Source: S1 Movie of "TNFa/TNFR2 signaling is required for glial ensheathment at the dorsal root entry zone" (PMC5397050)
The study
The authors use live imaging in zebrafish, together with mouse genetics, to study how sensory neurons of the dorsal root ganglia (DRG) and their associated glia build the nerve that links the periphery to the spinal cord. A mature DRG neuron has a peripheral axon and a central axon; the central one crosses into the spinal cord at the dorsal root entry zone (DREZ).

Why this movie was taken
It is part of the basic description of early DRG neurons, with no stated treatment. A living, anaesthetised Tg(ngn1:egfp) embryo, mounted on its side, was filmed by spinning disc confocal from 48 to 72 hours post fertilization. GFP, shown in grey, is driven by neurogenin1 regulatory sequences and labels developing DRG neurons; other cells are also bright, but nothing is labelled in the frames. Single panel, one frame every 5 min, printed clock (h:min) from 00:00 to 23:25. The red dot is an added tracking mark, probably on the tip of a process. No scale bar or orientation is shown.

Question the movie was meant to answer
How do the processes of a young DRG neuron change over this day, when and in which directions do they extend, and by what path and at what speed?

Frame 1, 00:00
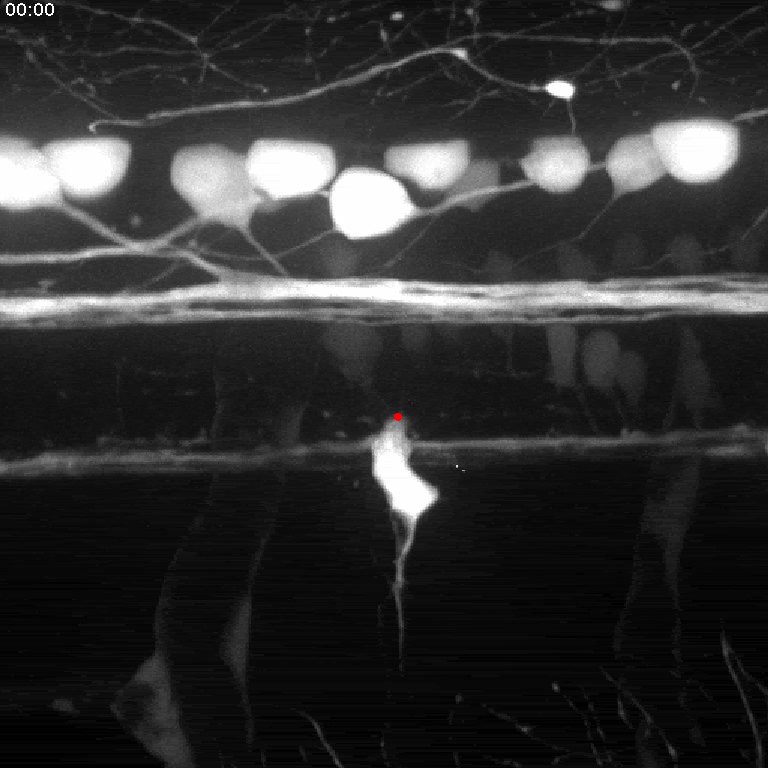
A young dorsal root ganglion (DRG) neuron is being filmed as it builds the link between the body and the spinal cord. DRG neurons arise from neural crest and settle beside the cord. Each normally sends a peripheral axon outward to sense touch or damage, and a central axon that enters the cord at the DREZ and joins the dorsal sensory tract.

The large, bright cells in the dorsal cord are almost certainly Rohon-Beard neurons, the earlier touch-sensing population. Their axons bundle into the thick band below them, probably the dorsal longitudinal fasciculus, and their peripheral branches probably form the fine network above. This sets dorsal as up. The thinner band beside the DRG cell is probably a ventral cord tract.

At the start, the DRG neuron is already polarized but not yet connected. Its elongated body, possibly two overlapping cells, sends a thin, tapering process ventrally, presumably the early peripheral axon. Dorsally it has only a short, blunt protrusion, where the tracking dot sits, and a clear gap separates this from the dorsal tract. The peripheral side therefore seems to be ahead here. The movie can show when a central process forms, whether it heads straight for the tract, and whether it pauses or turns at the cord's edge.

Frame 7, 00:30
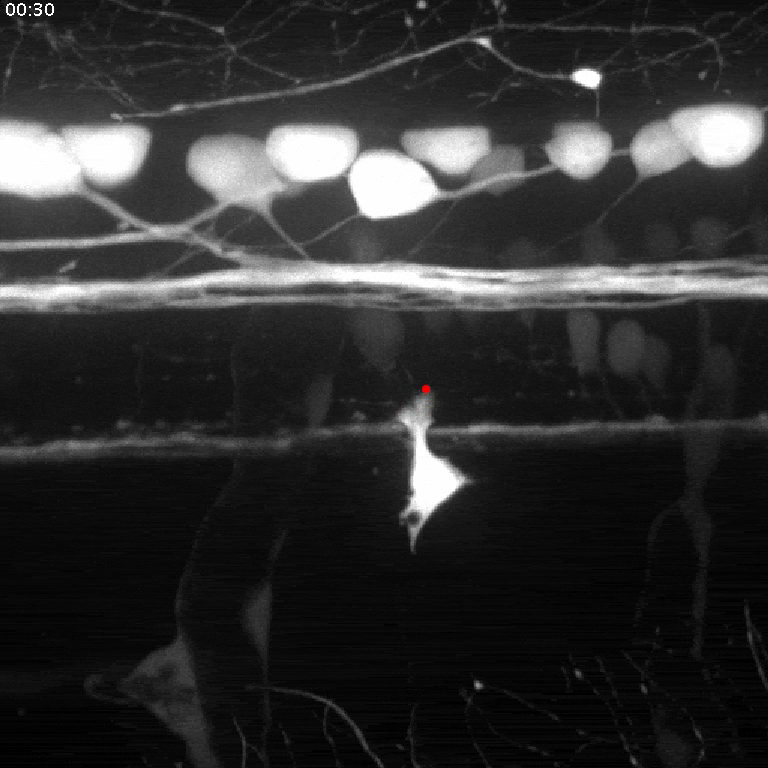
The DRG neuron is withdrawing its ventral process while it remodels its dorsal end. The long ventral process shortens steadily over about 25 minutes, leaving a short, tapered stub. The stub thickens as the process shortens, so this is probably true retraction rather than loss of focus. The process may have been exploratory, or an early peripheral axon that lost its hold, so retraction alone does not settle its identity.

Over the same half hour, the blunt dorsal end narrows into a distinct neck topped by a flared, uneven tip with a small side branch, which looks like a young growth cone and is probably the start of the central axon. The cell body becomes triangular, with a pointed corner on one side. About half of the tip's apparent rise is whole-embryo drift; measured against the dorsal tract it gains only about an eighth of the gap, and a clear gap remains. The neuron is therefore mostly remodelling, likely through local actin and microtubule rearrangement, before any sustained extension.

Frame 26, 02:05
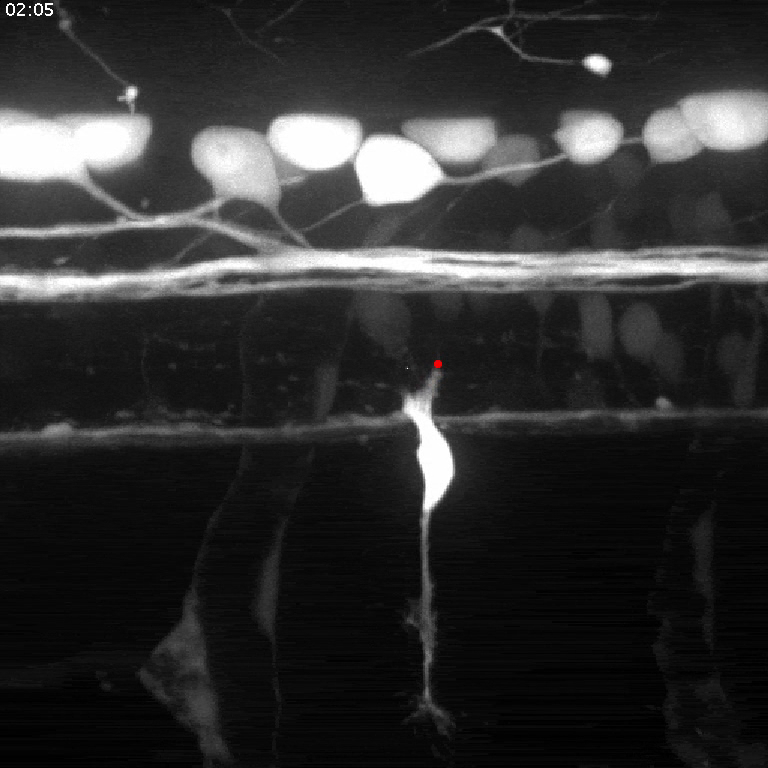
The DRG neuron is regrowing its ventral process, probably the peripheral axon, while its dorsal side still explores. From the stub, the process lengthens rapidly over the first half hour, then more slowly, and becomes a long, thin shaft with side filopodia and a splayed growth cone. The earlier withdrawal was therefore temporary, and the peripheral side leads. Dynamic actin in the growth cone probably probes the path while microtubules stabilise the shaft behind.

The dorsal tip first pulls back to a short, flared end by about 01:00. It then throws out a thin probe at 01:10, which crosses roughly a quarter of the gap to the tract and collapses within 10 minutes, so a first attempt at dorsal growth fails. From about 01:50 a slender, slanting extension follows. Measured against the dorsal tract, it ends only slightly closer than at 00:30, and no contact is visible. The cell body loses its side corner and becomes a smooth spindle, so the neuron is now clearly bipolar. The skin network's fading probably reflects a focus shift, not lost arbors.

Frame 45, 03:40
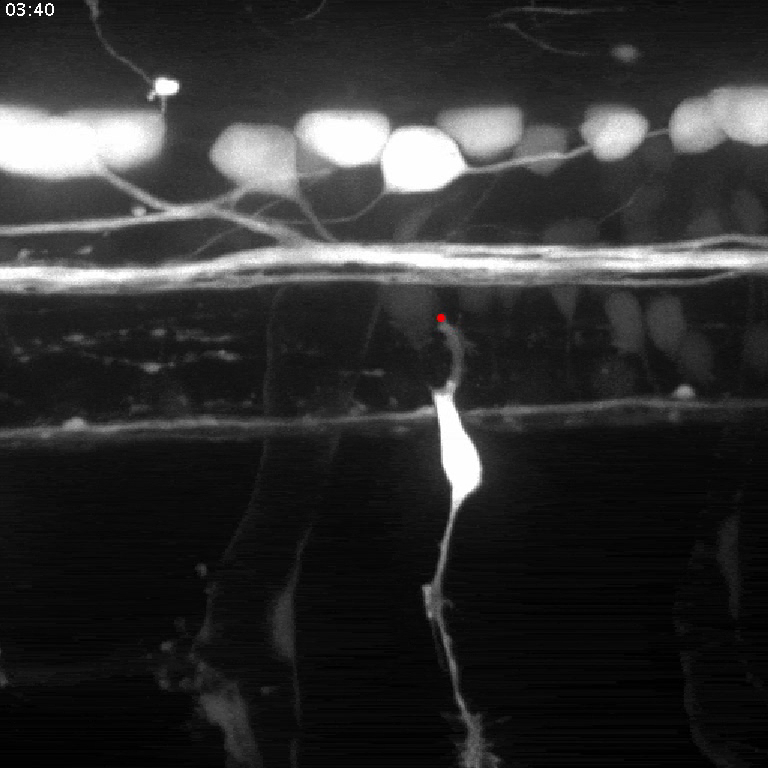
The DRG neuron is now committing one dorsal process to the cord side, probably its central axon. After a brief pullback at 02:20, the slender extension grows in bursts rather than steadily: it hovers from 02:25 to 02:45, jumps by about a third of a soma length in the next 10 minutes, and reaches its farthest point at 03:10, having crossed more than half the gap to the dorsal tract. The competing prong beside it shrinks to a small spike on the neuron's shoulder. Drift cannot explain this, since the tract barely moves. By 03:20 the tip has lost over a third of that gain, and the shaft thickens and bows, with fine side filopodia; by 03:40 most of the loss is recovered and the tip bends to one side. The growth cone is probably testing the surface near the cord's edge, but no contact is visible and entry can't be judged here.

The ventral process grows too, but in phases: its shaft broadens into a ruffled, filopodia-rich stretch while the tip stalls, then it slims and the growth cone advances after 03:10 to the edge of view. Both ends thus extend in the same interval, so the peripheral side no longer grows alone.

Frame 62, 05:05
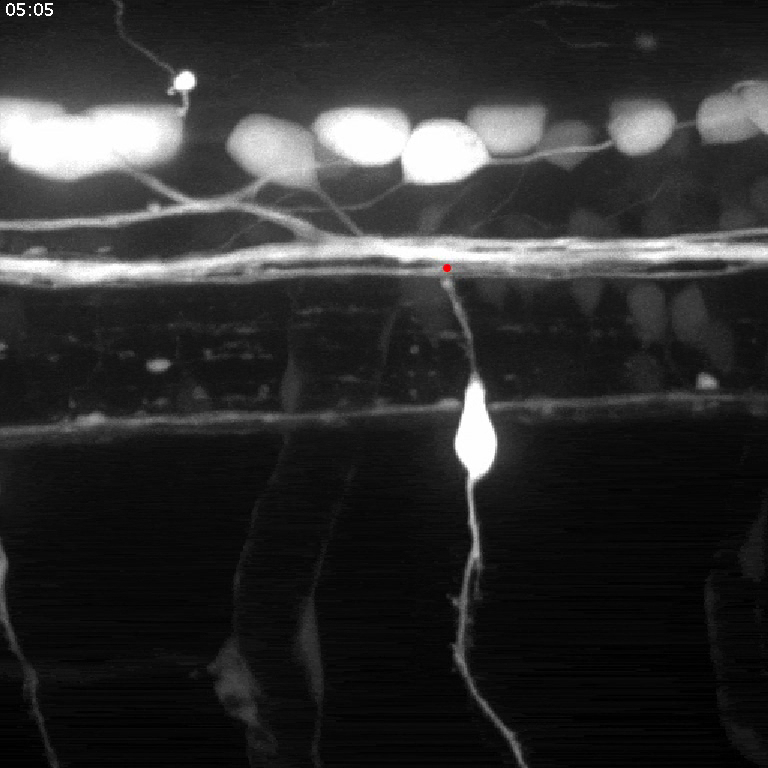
The DRG neuron brings its central axon to the dorsal tract, probably close to its future DREZ. The tip advances by 03:55, flares, then makes almost no net progress until about 04:20, still about a third of a soma length short. It then closes the remaining gap over 40 minutes, with a short halt and a renewed flare around 04:40–04:50, and reaches the tract's ventral edge by 05:00–05:05. The tract and the top of the cell body keep nearly the same spacing, so this is axon growth rather than drift or cell migration. During the advance the shaft thins and straightens, probably because microtubules consolidate it, and on arrival the flared tip compacts into a bright bulb. In other zebrafish work, pioneer DRG growth cones swell at the DREZ and breach the cord edge with actin-rich invasive structures (PMC6362287), but overlap in this side view doesn't prove contact or entry.

The shoulder spike disappears and the cell body becomes a smooth teardrop, fitting commitment to a single central process. Ventrally, the leading growth cone passes out of view by 03:55, but a second ruffled, growth-cone-like patch reaches the edge of view by 04:25 and gives way to slender shaft by 04:50. This could be a travelling actin-rich wave or a second axon following the first.

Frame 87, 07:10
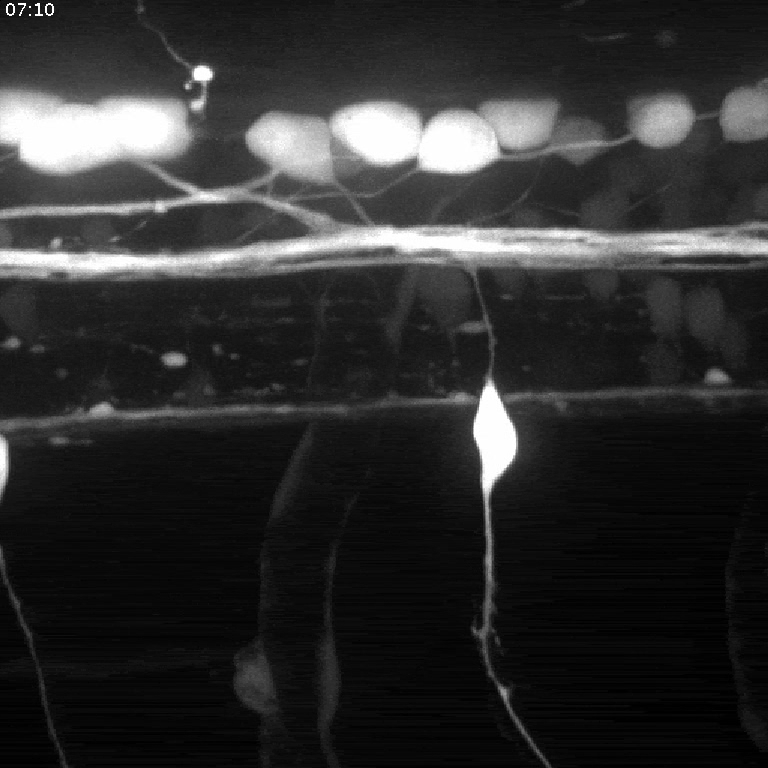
The DRG neuron's central growth cone stalls at the dorsal tract's edge and then enters the tract's territory, probably crossing its DREZ. From about 05:00 to 05:30 the tip sits at the ventral edge as a bright, swollen bulb. Between 05:30 and 05:40 the bulb disperses as a bright patch spreads among the tract's ventral fibres, mainly on the side toward the neighbouring DRG neuron; the patch fades by about 05:50. A thin shaft then runs unbroken into the tract and stays there through 07:10. This fits a growth cone that invades, turns and moves on, leaving a consolidated axon. In other zebrafish work, pioneer growth cones swell and stall at the DREZ, and this structure disassembles as the axon resumes growth (PMC6362287). The bright tract hides the onward course, and a side view can't prove that the cord's edge was crossed. The soma keeps its distance from the tract, so the axon is not being shortened to pull the cell in.

Ventrally, side outgrowths come and go. A fork about one soma length down the peripheral axon collapses by 05:35, and another appears just below the soma by 05:40, enlarges by 06:10 and shrinks by 06:30. A swelling, then filopodial patches, next appear progressively farther out, probably a growth-cone-like actin wave, though a second axon following the first could look similar.

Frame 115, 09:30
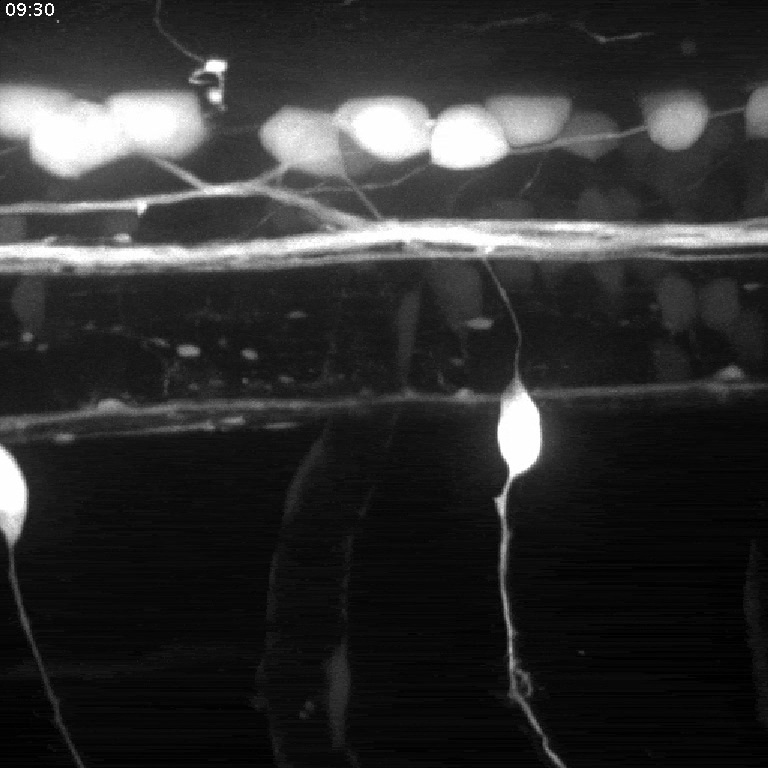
The DRG neuron keeps its central axon anchored at the dorsal tract while its soma remodels. The axon stays continuous with the tract but slants and bows more after 08:20. The soma, with the neighbouring DRG neuron entering view, shifts along the body relative to the dorsal Rohon-Beard somata, and the junction with the tract shifts too but by less. Tissue growth or movement probably carries soma and junction together, with the junction lagging, and the axon takes up the difference without detaching. From about 08:20 to 08:50 the soma rounds from a spindle into an oval. It then bulges briefly to one side by 09:05 and is oval again by 09:30, so its shape is labile, perhaps under cortical tension or pressure from unlabelled neighbours. A spur at the central axon's base at 09:05 is also gone by 09:30.

Along the peripheral axon, the earlier swelling gives way to new filopodia, both below the soma and farther out. A distal side twig extends by 08:45, then becomes a looped tuft by 09:30, so actin remodelling persists without a lasting branch. This favours my actin-wave idea, though a following axon remains possible.

Nearby, a dim rounded cell turns ragged by 07:55 and breaks into fragments, probably dying.

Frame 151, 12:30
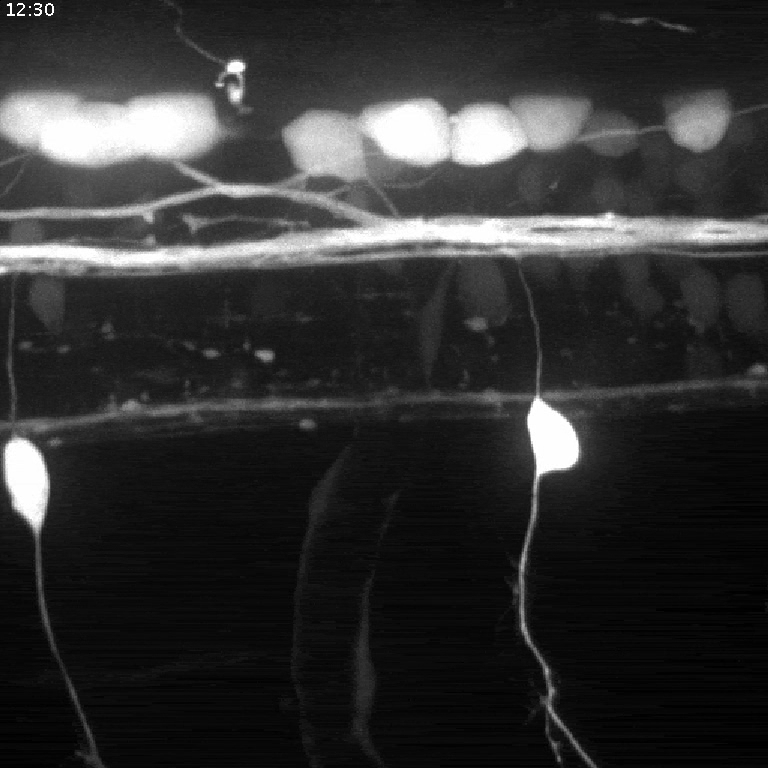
The DRG neuron keeps its central connection while its soma becomes lopsided and its peripheral axon begins to branch. The teardrop soma swells progressively to one side after about 11:30, so by 12:30 both axons leave along its opposite, flatter edge. This could be an early step from bipolar toward the pseudounipolar form known in mature vertebrate DRG neurons, although the axon bases remain well apart. The central axon sprouts a short spur at 12:00 but loses it by 12:30, and it then runs straighter to the tract.

Peripherally, side twigs emerge by 10:30 and one lengthens and curves by 11:00, but these are gone by 11:30. Outgrowth then concentrates distally, where a fork appears at about 11:30 and still stands at 12:30, outlasting the earlier twigs. A following axon remains possible.

The neighbouring DRG neuron also has a process reaching the dorsal tract. Just above the tract, a new fibre with a flared, filopodial growth cone emerges where a Rohon-Beard axon bundle joins, from about 09:45, and advances toward the level of the neighbouring DRG neuron. By 12:30 it has grown about one and a half soma lengths, so axons are still being added along the dorsal tract. It could be a DRG central branch, but its origin is hidden.

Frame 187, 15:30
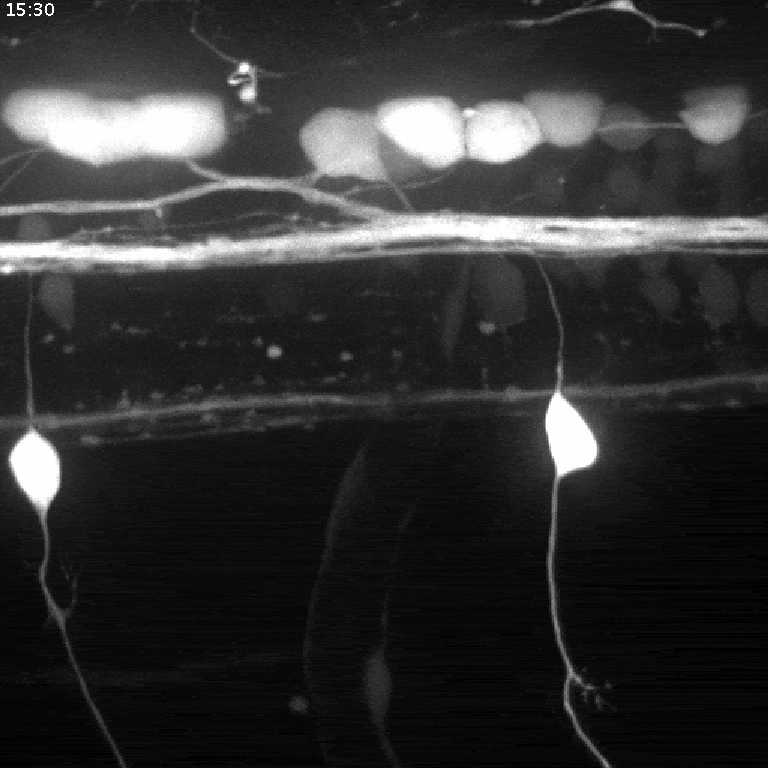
The DRG neuron holds its central connection for another three hours while its peripheral axon keeps testing side branches without keeping them. The central axon stays unbroken, and its upper end now curves along the tract's ventral edge, perhaps turning to follow longitudinal axons, though the bright tract hides its course. Tract, somata and axons mostly drift together.

Peripherally, the distal fork I called longer-lasting dwindles by 13:00 and is gone by about 13:15, so it stood for under two hours. A short tuft at the axon's bend flickers until about 14:30 and is gone by 14:40. Thickenings appear nearer the soma at 13:30–13:45 and again at about 15:00, and by 15:10–15:30 a new branched tuft grows at the bend. This could be repeated actin waves delivering material to a favoured branching site. The soma stays lopsided, with no further approach to pseudounipolar form.

The neighbouring DRG neuron's soma shortens and rounds, and its axon kinks and sprouts a twig by 14:30, then bears a curved side branch at 15:30. The growth cone above the tract keeps advancing, about two soma lengths farther by roughly 14:10, nearing the level of the neighbouring neuron's entry and leaving a slender fibre behind. This is sustained axon extension within the cord, unlike the failed peripheral twigs.

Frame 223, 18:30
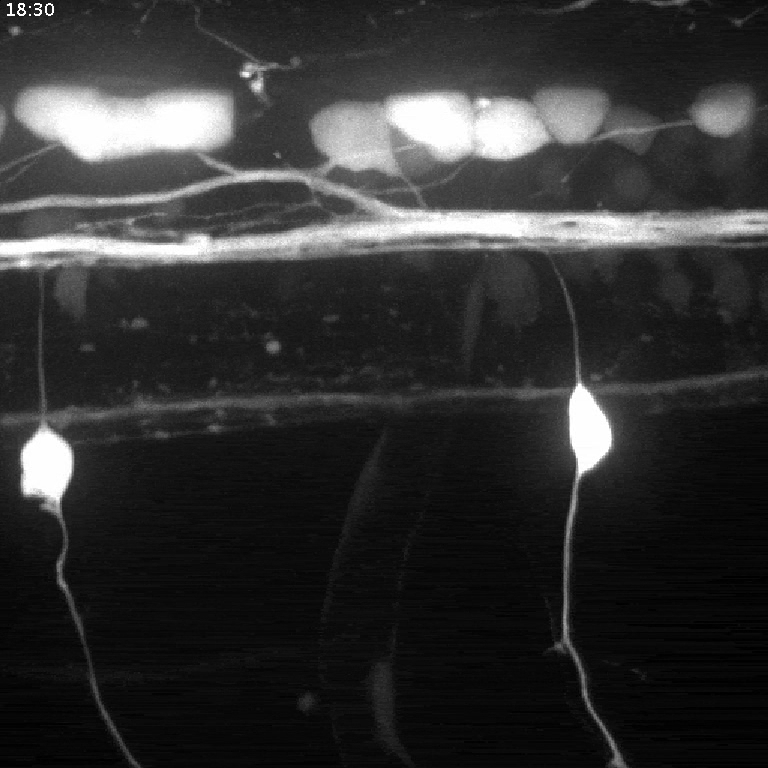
The DRG neuron keeps its central axon attached to the dorsal tract while its peripheral axon goes on making and discarding side branches. The central axon kinks and bears a tiny spur at 16:00, then smooths by 16:30 without breaking, so its shaft can still protrude locally while the connection holds.

Peripherally, the tuft lengthens into a long, branched twig by 15:45, curls by 16:00 and is gone by 16:15–16:30, when smaller forks mark the axon nearer the soma. The shaft is nearly smooth at 17:00. By 17:20–17:30 a slender process appears on the opposite side, running back toward the soma from near the bend. It is lost by about 18:00, as a second, splayed tuft grows from the shaft nearer the soma; this too shrinks to a stub by 18:30. The roots of successive twigs differ, so they mark a branching-prone stretch rather than one fixed site. Actin-driven twigs are probably lost unless microtubules stabilise them.

The soma narrows, widens, then narrows again, so its lopsidedness is reversible, weakening my pseudounipolar suggestion. The neighbouring DRG neuron loses its side branch by 16:30; from about 18:15 its soma bulges raggedly at the peripheral axon's base, a bleb or the start of another outgrowth.

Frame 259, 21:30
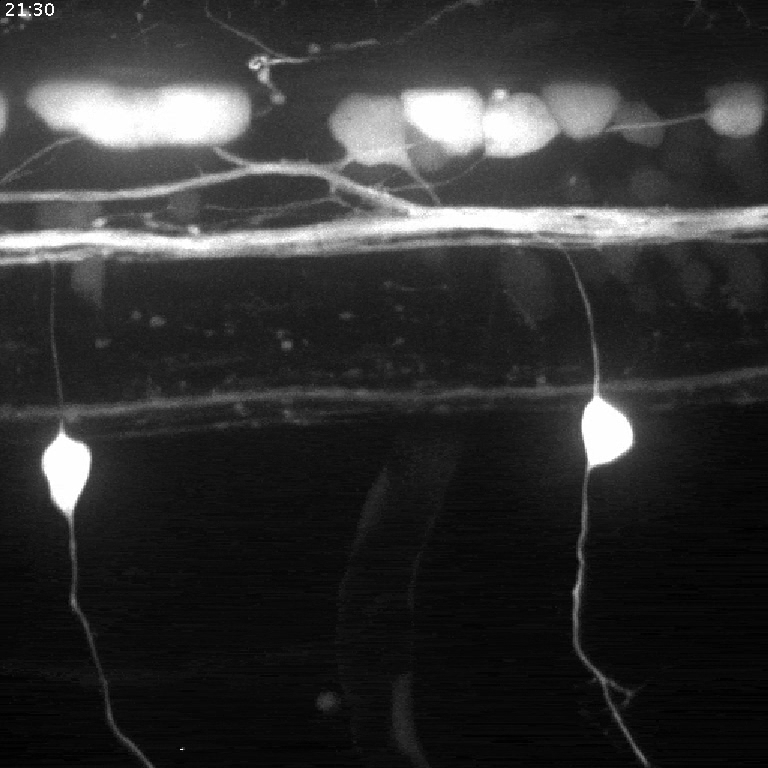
The DRG neuron keeps its central connection while its soma and peripheral axon remodel. The central axon never breaks from the dorsal tract. Where it meets the tract, from about 18:45, it crosses a fine strand that separates from the tract's ventral edge and runs both ways along the cord. This could be a T-shaped split of the central axon or a neighbouring fibre lifted from the bundle. The soma is notched on one side into two unequal lobes by 19:30, regains one outline by 20:00, then shortens and bulges to one side by 21:30. Because the lobes rejoin, this looks like a passing constriction, from cortical contraction or squeezing by unlabelled neighbours such as glia, rather than division.

The peripheral axon sharpens its kink by 19:30 and folds into a tight S between 20:30 and 21:00. By 21:30 the fold has largely straightened, and a forked, filopodial twig stands just beyond the bend. Slack between better-anchored stretches could cause such buckling, and the kink may help trap actin and membrane there. The twig's persistence is unknown.

The neighbouring DRG neuron loses its ragged protrusion by 18:40, as a swelling appears on the base of its peripheral axon and fades within about half an hour. No branch forms, so the bulge probably drained into the axon. The fibre above the tract now looks beaded, perhaps with varicosities.

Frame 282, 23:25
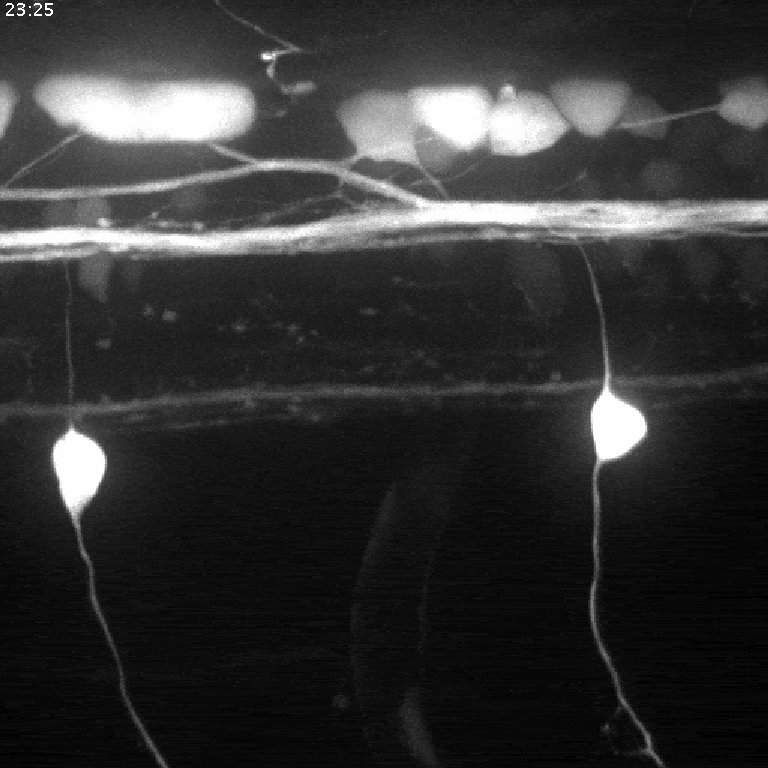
The DRG neuron ends the day with its central connection intact, while its peripheral axon still makes short-lived side twigs. The central axon stays continuous and, at the tract, bends obliquely into its ventral fibres. This fits turning along the cord, though the tract still hides its end and any branch there. The soma keeps its one-sided bulge, with the axon bases still separate, so it remains bipolar.

Along the peripheral axon, the forked twig is gone by 21:50 and small processes appear on the opposite side of the bend. By 22:45 twigs project from both sides; by 23:05 only a small distal bump remains, and by 23:25 thin, hooked twigs stand still farther out. This outward sequence favours travelling actin-rich activity over one fixed branching site, weakening my favoured-zone idea, though separate twigs arising in turn are possible. The bend also relaxes into a smooth curve, perhaps as slack is taken up.

The neighbouring DRG neuron's axon straightens without lasting branches, so both cells appear to have stable main axons.

